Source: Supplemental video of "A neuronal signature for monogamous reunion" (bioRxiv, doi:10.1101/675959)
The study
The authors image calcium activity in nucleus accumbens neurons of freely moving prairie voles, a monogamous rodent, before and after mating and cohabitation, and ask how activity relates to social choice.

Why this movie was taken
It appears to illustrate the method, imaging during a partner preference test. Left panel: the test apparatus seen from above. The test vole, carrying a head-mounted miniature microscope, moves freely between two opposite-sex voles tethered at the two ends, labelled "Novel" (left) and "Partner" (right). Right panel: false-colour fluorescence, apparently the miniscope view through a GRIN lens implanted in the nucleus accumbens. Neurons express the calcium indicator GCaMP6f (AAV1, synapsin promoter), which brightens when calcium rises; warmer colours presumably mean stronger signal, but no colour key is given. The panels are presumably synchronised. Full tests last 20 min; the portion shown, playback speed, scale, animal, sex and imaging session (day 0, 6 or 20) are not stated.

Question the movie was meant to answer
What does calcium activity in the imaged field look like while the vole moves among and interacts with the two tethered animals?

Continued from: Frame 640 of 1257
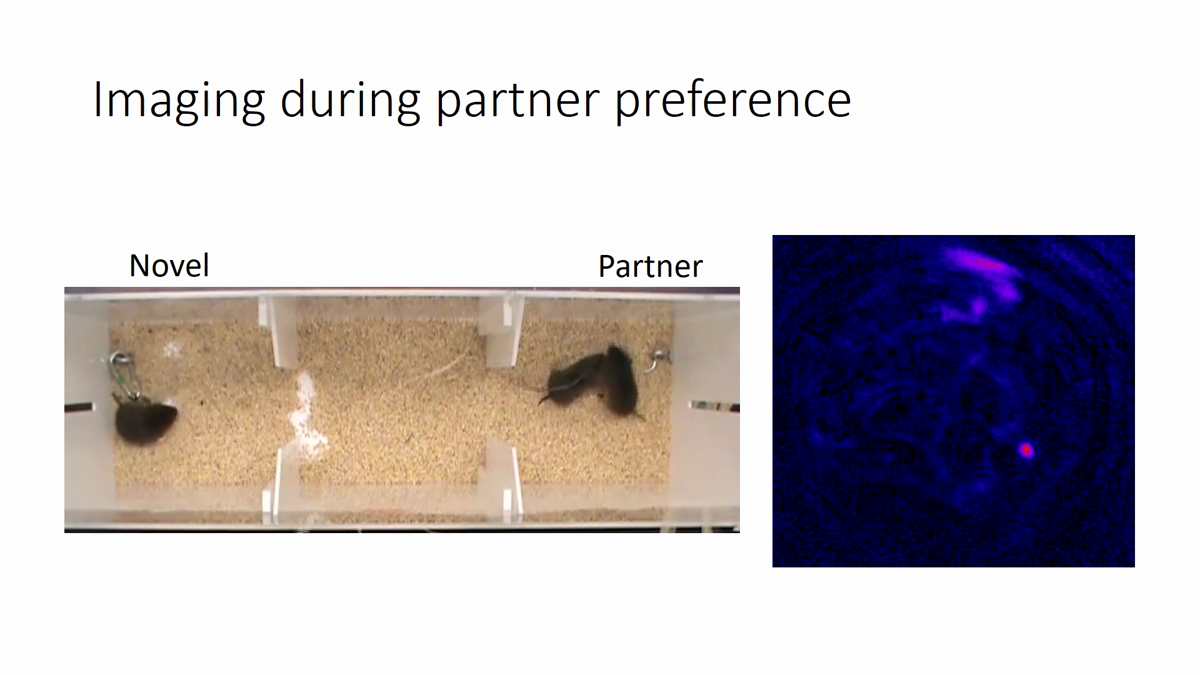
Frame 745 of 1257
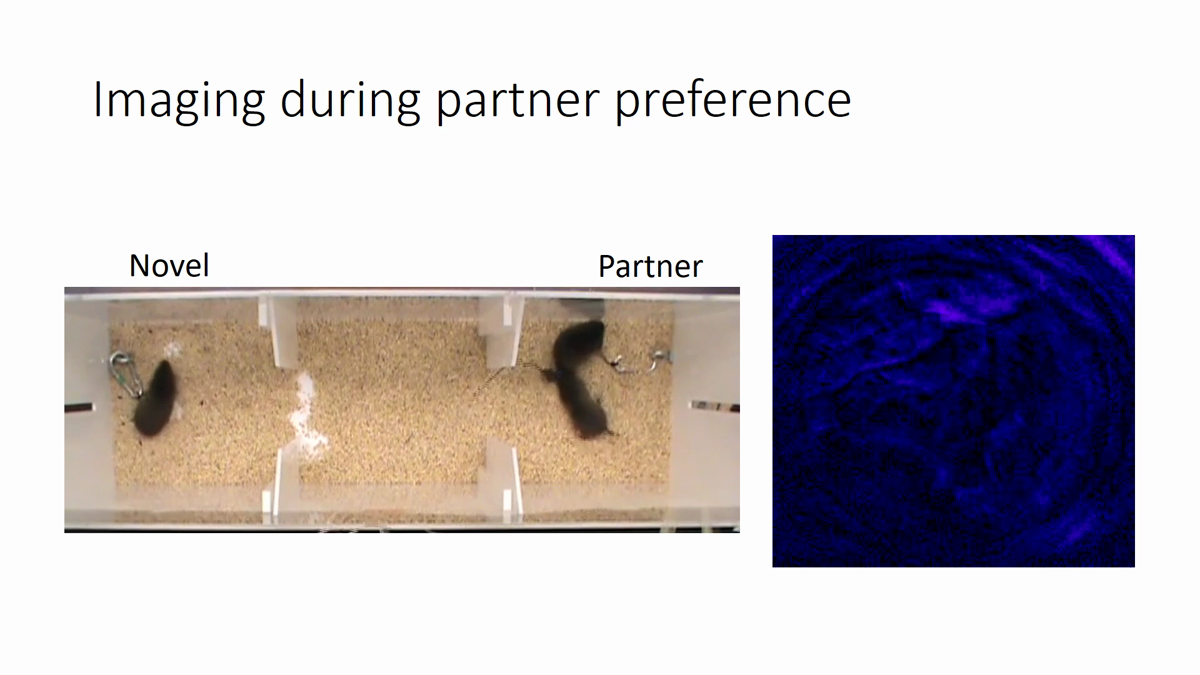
The accumbens drops into a long lull while the test vole stays in tight contact with its partner. The peripheral soma that had just fired again is dark by the next sampled moment and the top-edge group has dimmed, so neither drive was sustained. Weak sources replace them: a small soma on the opposite side with two diffuse edge patches, then one compact lower source. The field then stays nearly quiet.

The voles overlap closely and turn against each other throughout, so neither partner contact nor this movement keeps these cells active. Similar lulls occurred beside the stranger, so quiet is not partner-specific. Spiny neurons probably fall back toward their silent resting state when converging excitation wanes, although local inhibition could contribute and this view cannot tell them apart.

As the pair stretches out at the end, a broad upper patch brightens modestly. Fine lines appear across the field at the same time, so brain motion may account for part of it.

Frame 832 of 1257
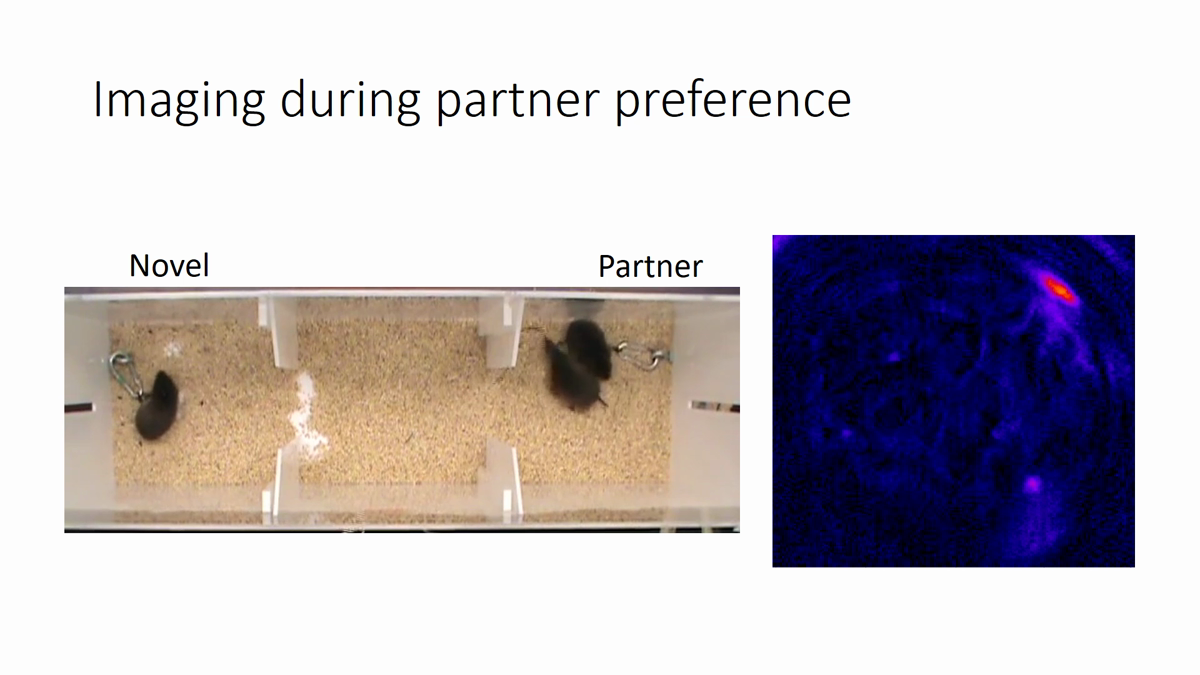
The accumbens leaves its lull through overlapping single-cell events rather than one joint burst, while the test vole stays with its partner. One upper source lights briefly and fades while the pair is stretched out in contact. After the voles draw alongside and overlap tightly, a compact soma in the central field flares to become the brightest source seen so far. It dims at a fixed position as they loosen, and is almost gone once they lie side by side again. It takes about 15 frames to lose half its signal, longer than a lower soma in this interval (about 9), so some firing probably continued during its decline.

While it fades, a strong source near the top edge flares, then a small rim source and the lower soma, and last a strong upper-edge source. The lower soma is already fading as a diffuse patch appears below it. It lies exactly where a soma fired beside the stranger, so that cell is probably active with both animals. Shifts in posture accompany the handover, but sniffing or arousal could equally drive it.

The broad upper patch held a similar shape through most of this interval, so slow background explains it better than a brief movement.

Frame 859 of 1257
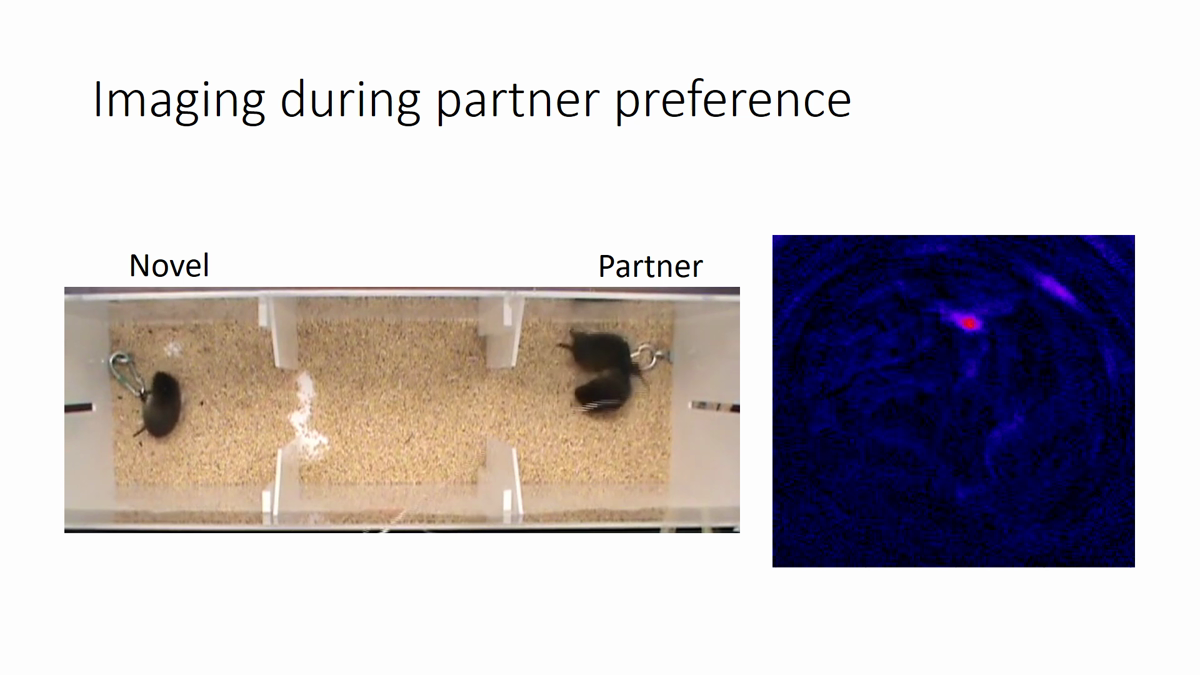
The accumbens hands activity from the edge of the field to an upper source while the test vole stays against its partner. As the pair draws side by side, the lower soma and its diffuse patch fade and a second compact soma lights nearer the centre, along with small sources on the opposite side. Both somata are visible together, about two cell widths apart, so they are separate neurons. The newcomer sits where a soma fired twice around first contact with the partner, so that cell is probably driven repeatedly. It then dims at a fixed position while the upper-edge source declines slowly, suggesting a larger calcium load or some continued firing.

With only that edge source still clearly lit, the voles curl around each other and a strong upper source, probably a soma, flares and then weakens slightly. Turning could have recruited it, but similar turning accompanied the earlier lull, so that movement alone is not sufficient. A source at the same position joined the first joint burst beside the stranger.

The narrow track brightens with this source but fades faster. A thin dendrite could clear calcium that quickly, although their earlier dissociation still favours background light or separate cells.

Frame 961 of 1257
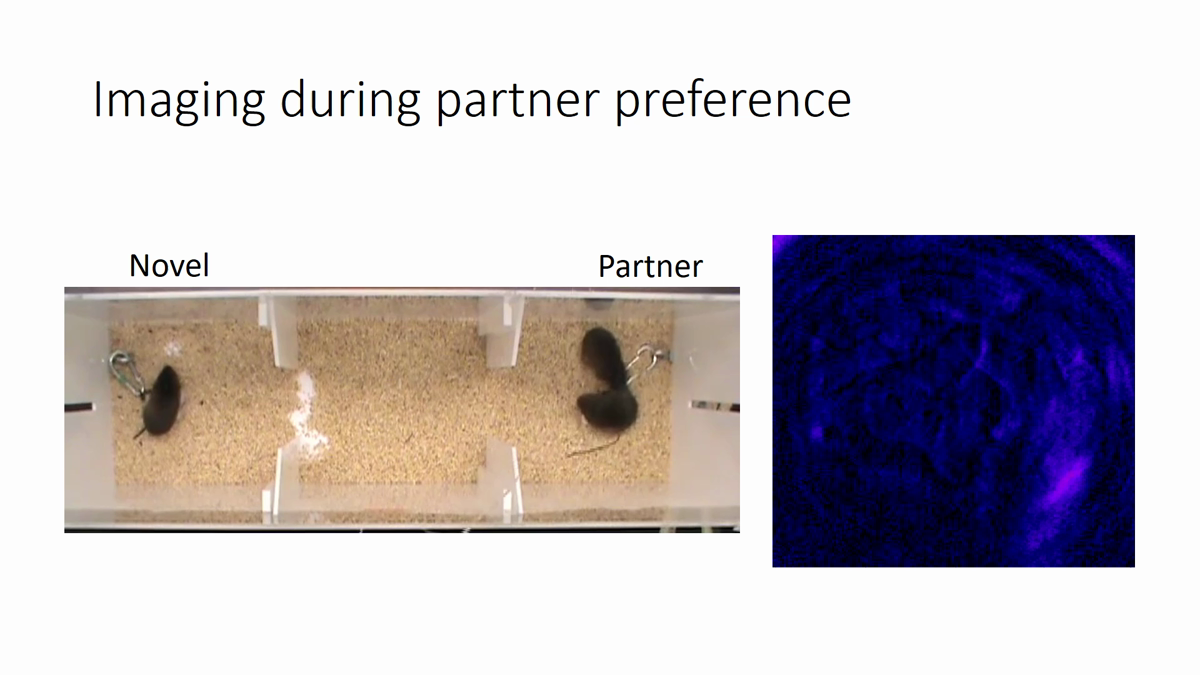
The accumbens fires one of its strongest joint bursts, runs down to near silence, then drives a single cell, all while the test vole stays against its partner. As the curled pair straightens, the upper source goes dark and an elongated lower rim source starts to rise. A compact upper source flickers beside the dark one, and then a very strong source nearer the top edge takes over, peaking within a few frames of the rim source. Both decline together, a small neighbour lights late beside the top one, and the rim source then flares again before fading, so it was driven twice.

The rim source is stretched along the field edge, as others there are; GRIN-lens distortion could stretch a soma this way, so the shape is weak evidence for a process.

The voles hold nearly the same posture through the decay, the lull and a brief flare of one upper soma, so contact and posture again fail to predict activity. That soma sits exactly where one fired repeatedly beside the stranger, so the same cell is probably active with both animals. The final broad peripheral glow appears with sharper strands and a bright corner, so brain motion or background may contribute to it.

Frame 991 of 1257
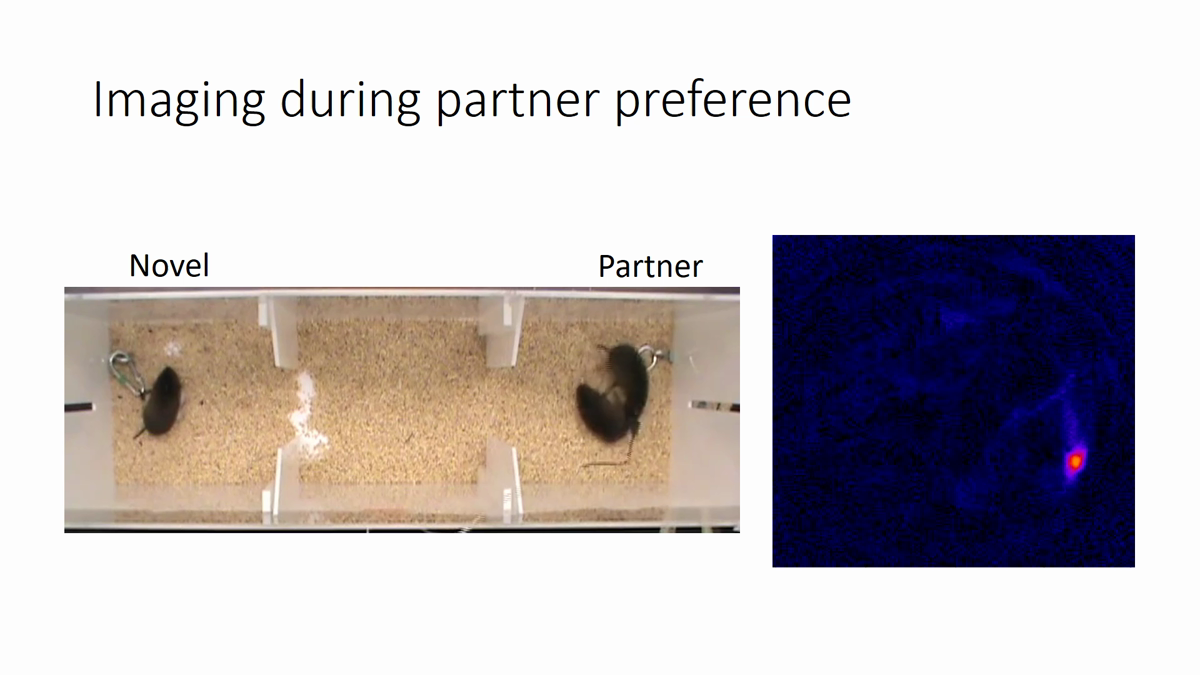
The accumbens drops to near silence, then recruits a peripheral burst that narrows to one cell while the test vole stays with its partner. The broad peripheral glow fades along with the strands and bright corner, favouring brain motion or background over firing. A compact soma near the field edge then lights up with an elongated patch beside it, and a diffuse group near the top follows. The patch and top group are soon nearly gone, but the soma stays bright at a fixed position, probably because it keeps firing.

Light spilling from that soma should fade in step with it, so the patch probably includes other cells or neuropil, or a dendrite clearing calcium faster. A soma in this region also outlasted its neighbours beside the stranger, but it lay more than one cell width nearer the field centre, so this is a different neuron. Prolonged firing is therefore not peculiar to one cell or to one animal.

The burst begins while the voles barely shift, before they curl tightly together, so curling did not start it.

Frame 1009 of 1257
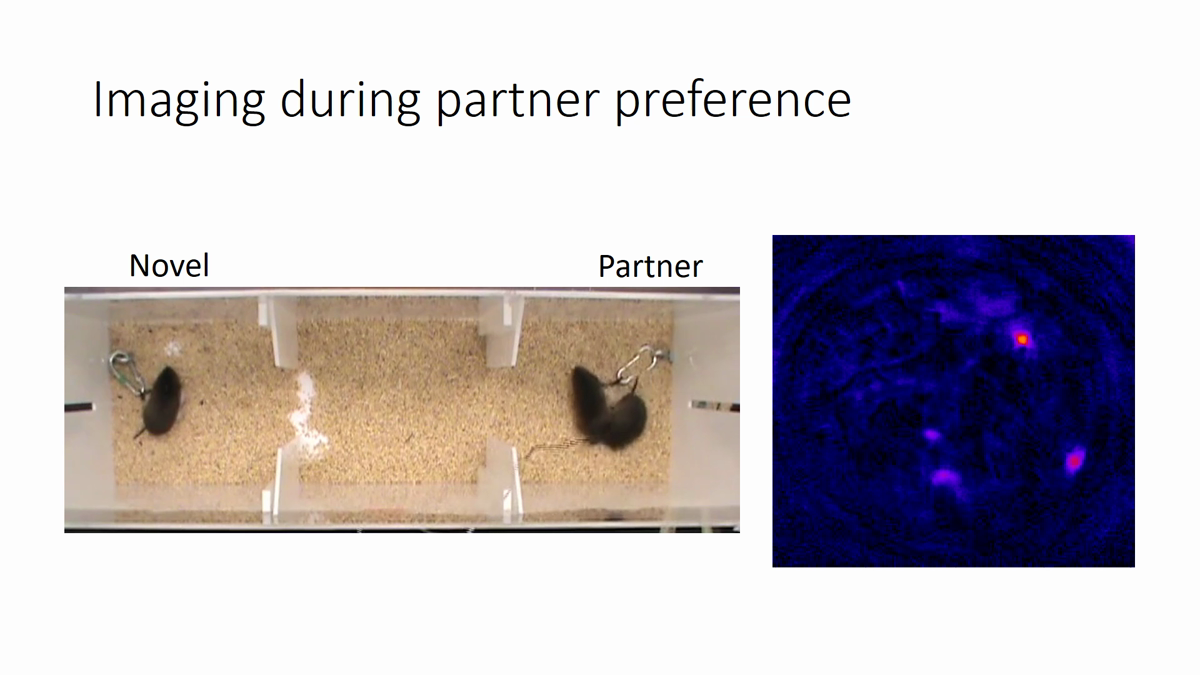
The accumbens hands activity from one long-lasting peripheral neuron to a scattered set of cells while the test vole stays in contact with its partner. The peripheral soma holds its GCaMP6f signal, then declines slowly in place, probably as its firing wanes. The glow beside it disappears much sooner, again favouring a separate source or a dendrite that clears calcium faster.

A faint central source lights first and is lost, followed by two lower ones, of which only one lasts. A second central source then appears slightly displaced from the first, so these are probably neighbouring neurons. Last, a compact upper soma climbs quickly at a fixed spot to become the strongest source, as expected when a burst opens calcium channels. It sits where a soma fired alone during the recent lull and several times beside the stranger, so this is probably one cell driven again.

The curled pair has meanwhile straightened and folded together again, and field-wide strands have sharpened, suggesting brain motion or a focus shift. That could contribute to the weak diffuse signals, but the upper soma rises after the strands have sharpened, which favours real firing there.

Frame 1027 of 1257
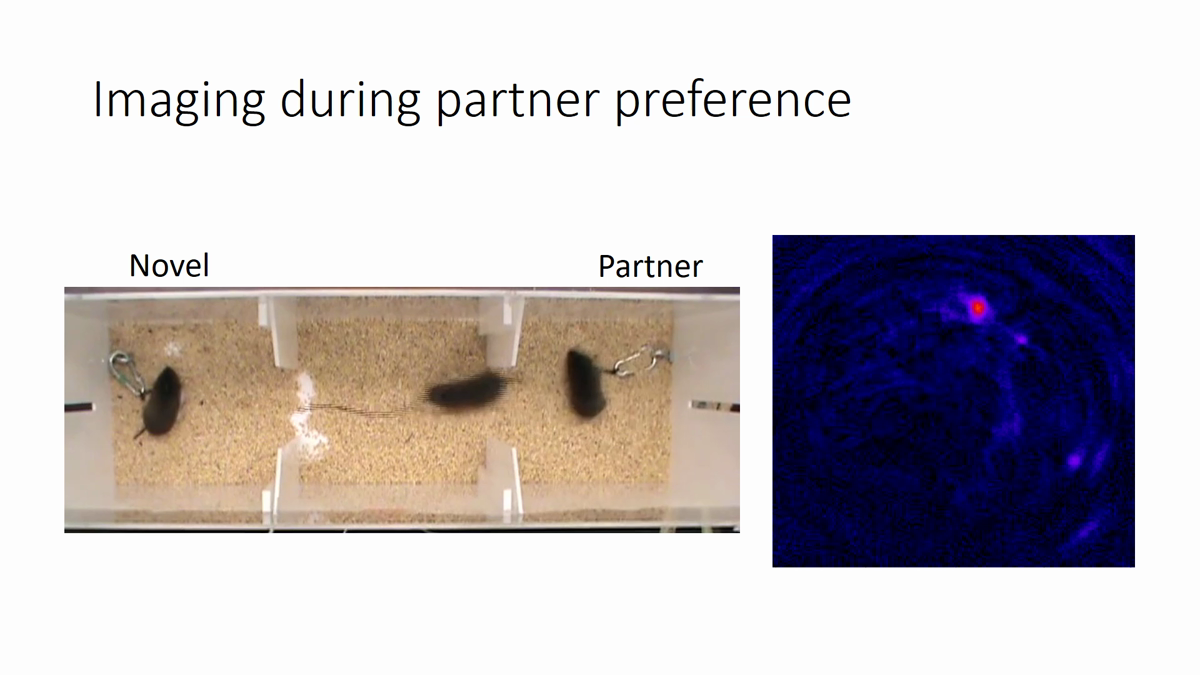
The accumbens hands activity from the contact-period neurons to another upper cell as the test vole leaves its partner. The two lower central sources fade first, while the pair is still folded together. The upper soma that had just flared stays strong briefly, then dims at a fixed spot as the test vole turns and pulls away, and the long-lasting peripheral soma continues its slow decline. Both decays fit waning firing and calcium clearance.

A weak rim source appears during the turn and soon fades. As contact breaks, another compact source, probably a soma, lights beside the fading upper one and strengthens as the vole enters the middle chamber. Both are visible together, so these are two neurons rather than one shifted by brain motion, and the field-wide strands are fading by then. The newcomer sits where a cell peaked during first contact with the partner, and where the movie's first active cell lay beside the stranger. One cell probably fires with either animal and on departure.

Leaving the stranger also brought a handover, so locomotion or loss of contact could explain both; nothing here isolates a response to the partner.

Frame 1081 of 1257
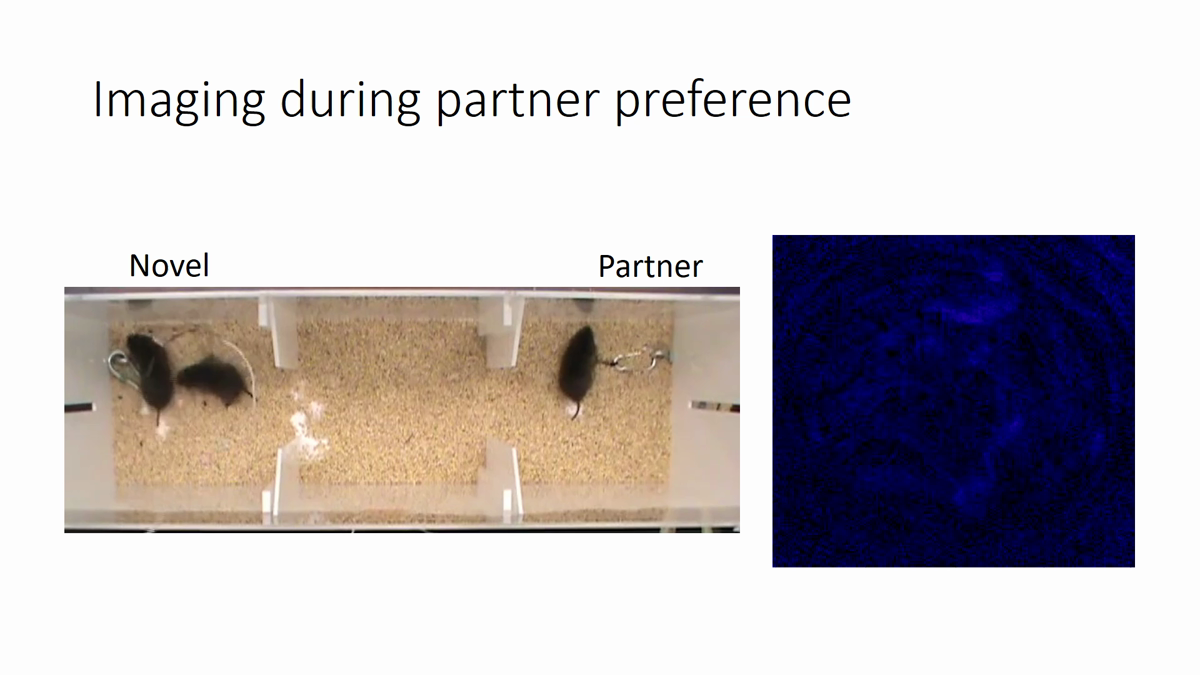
The accumbens passes activity from the upper soma to a rim source during the return crossing, then answers contact with the stranger with one brief paired burst before falling almost silent. The upper soma dims while the rim source flares as the vole reaches the stranger's doorway, and the rim source is already fading when the two come nearly nose to body. Touch therefore did not trigger it; locomotion, slowing or odour could have.

A rim source was also strong during the opposite crossing, but it lay more than 5% of the field width away, far more than the field has drifted, so these are different sources. This one also fired beside the stranger with no crossing, so it is not simply an approach cell.

Once the test vole is nosing the stranger's flank, a compact source near the top edge and a small soma on the opposite side flare together, nearly as strongly as the rim source, and decay within about ten frames. They are far apart, so shared input is plausible. Contact continues as they fade, so contact may help trigger firing but does not sustain it. The diffuse glow left along the strands is probably background.

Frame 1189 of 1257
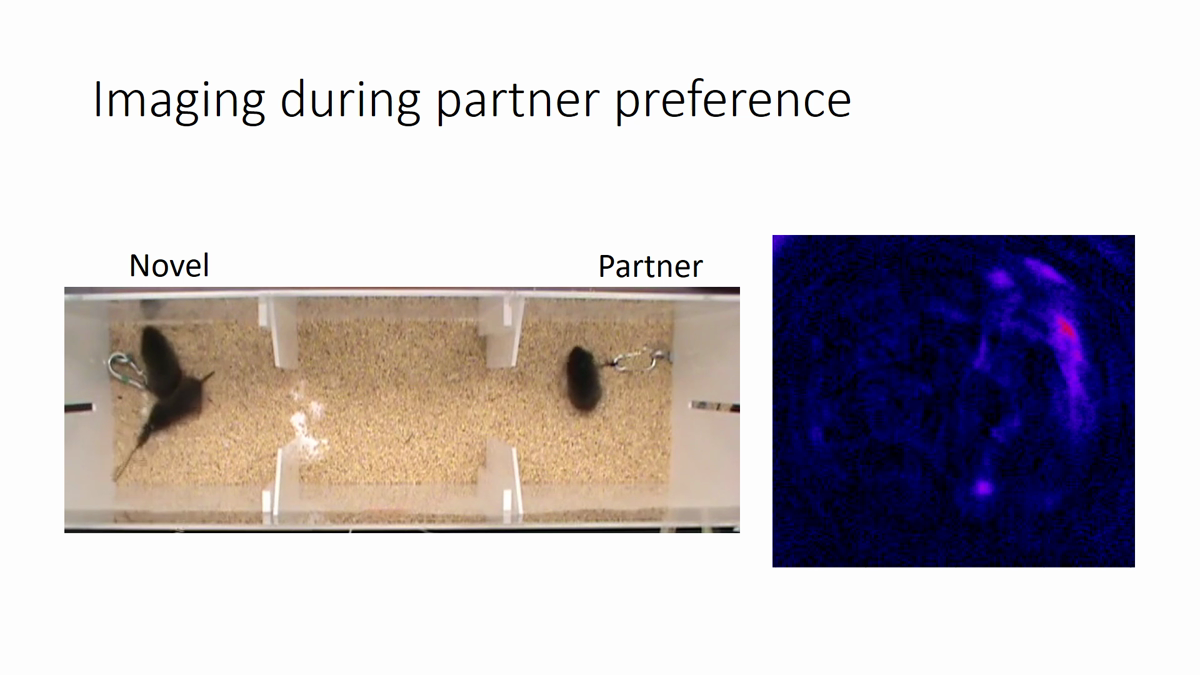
The accumbens stays near silence as the test vole keeps nosing the stranger's flank, then fires two brief pairs and a broader joint burst. A source near the top edge and one on the rim light together first, as the test vole swings from the flank to lie alongside. The rim source soon goes and the top one leaves only a faint residue in place, as expected of short firing followed by calcium clearance. After a lull, a strong upper rim source and a small lower one flare. The upper one then dims in place and the lower one vanishes, while an elongated rim group, an upper source and a different compact lower soma take over.

The first pair could reflect the swing, but posture changes only gradually through the lull and the later bursts, so contact is compatible with both quiet and firing. Shared input is plausible for the wide joint burst, although the narrow track and a bright corner also appear, so background may contribute. The top-edge source lies where one of the cells in the paired burst on arrival fired, so renewed recruitment partly reuses the same neurons, perhaps with sniffing or arousal.

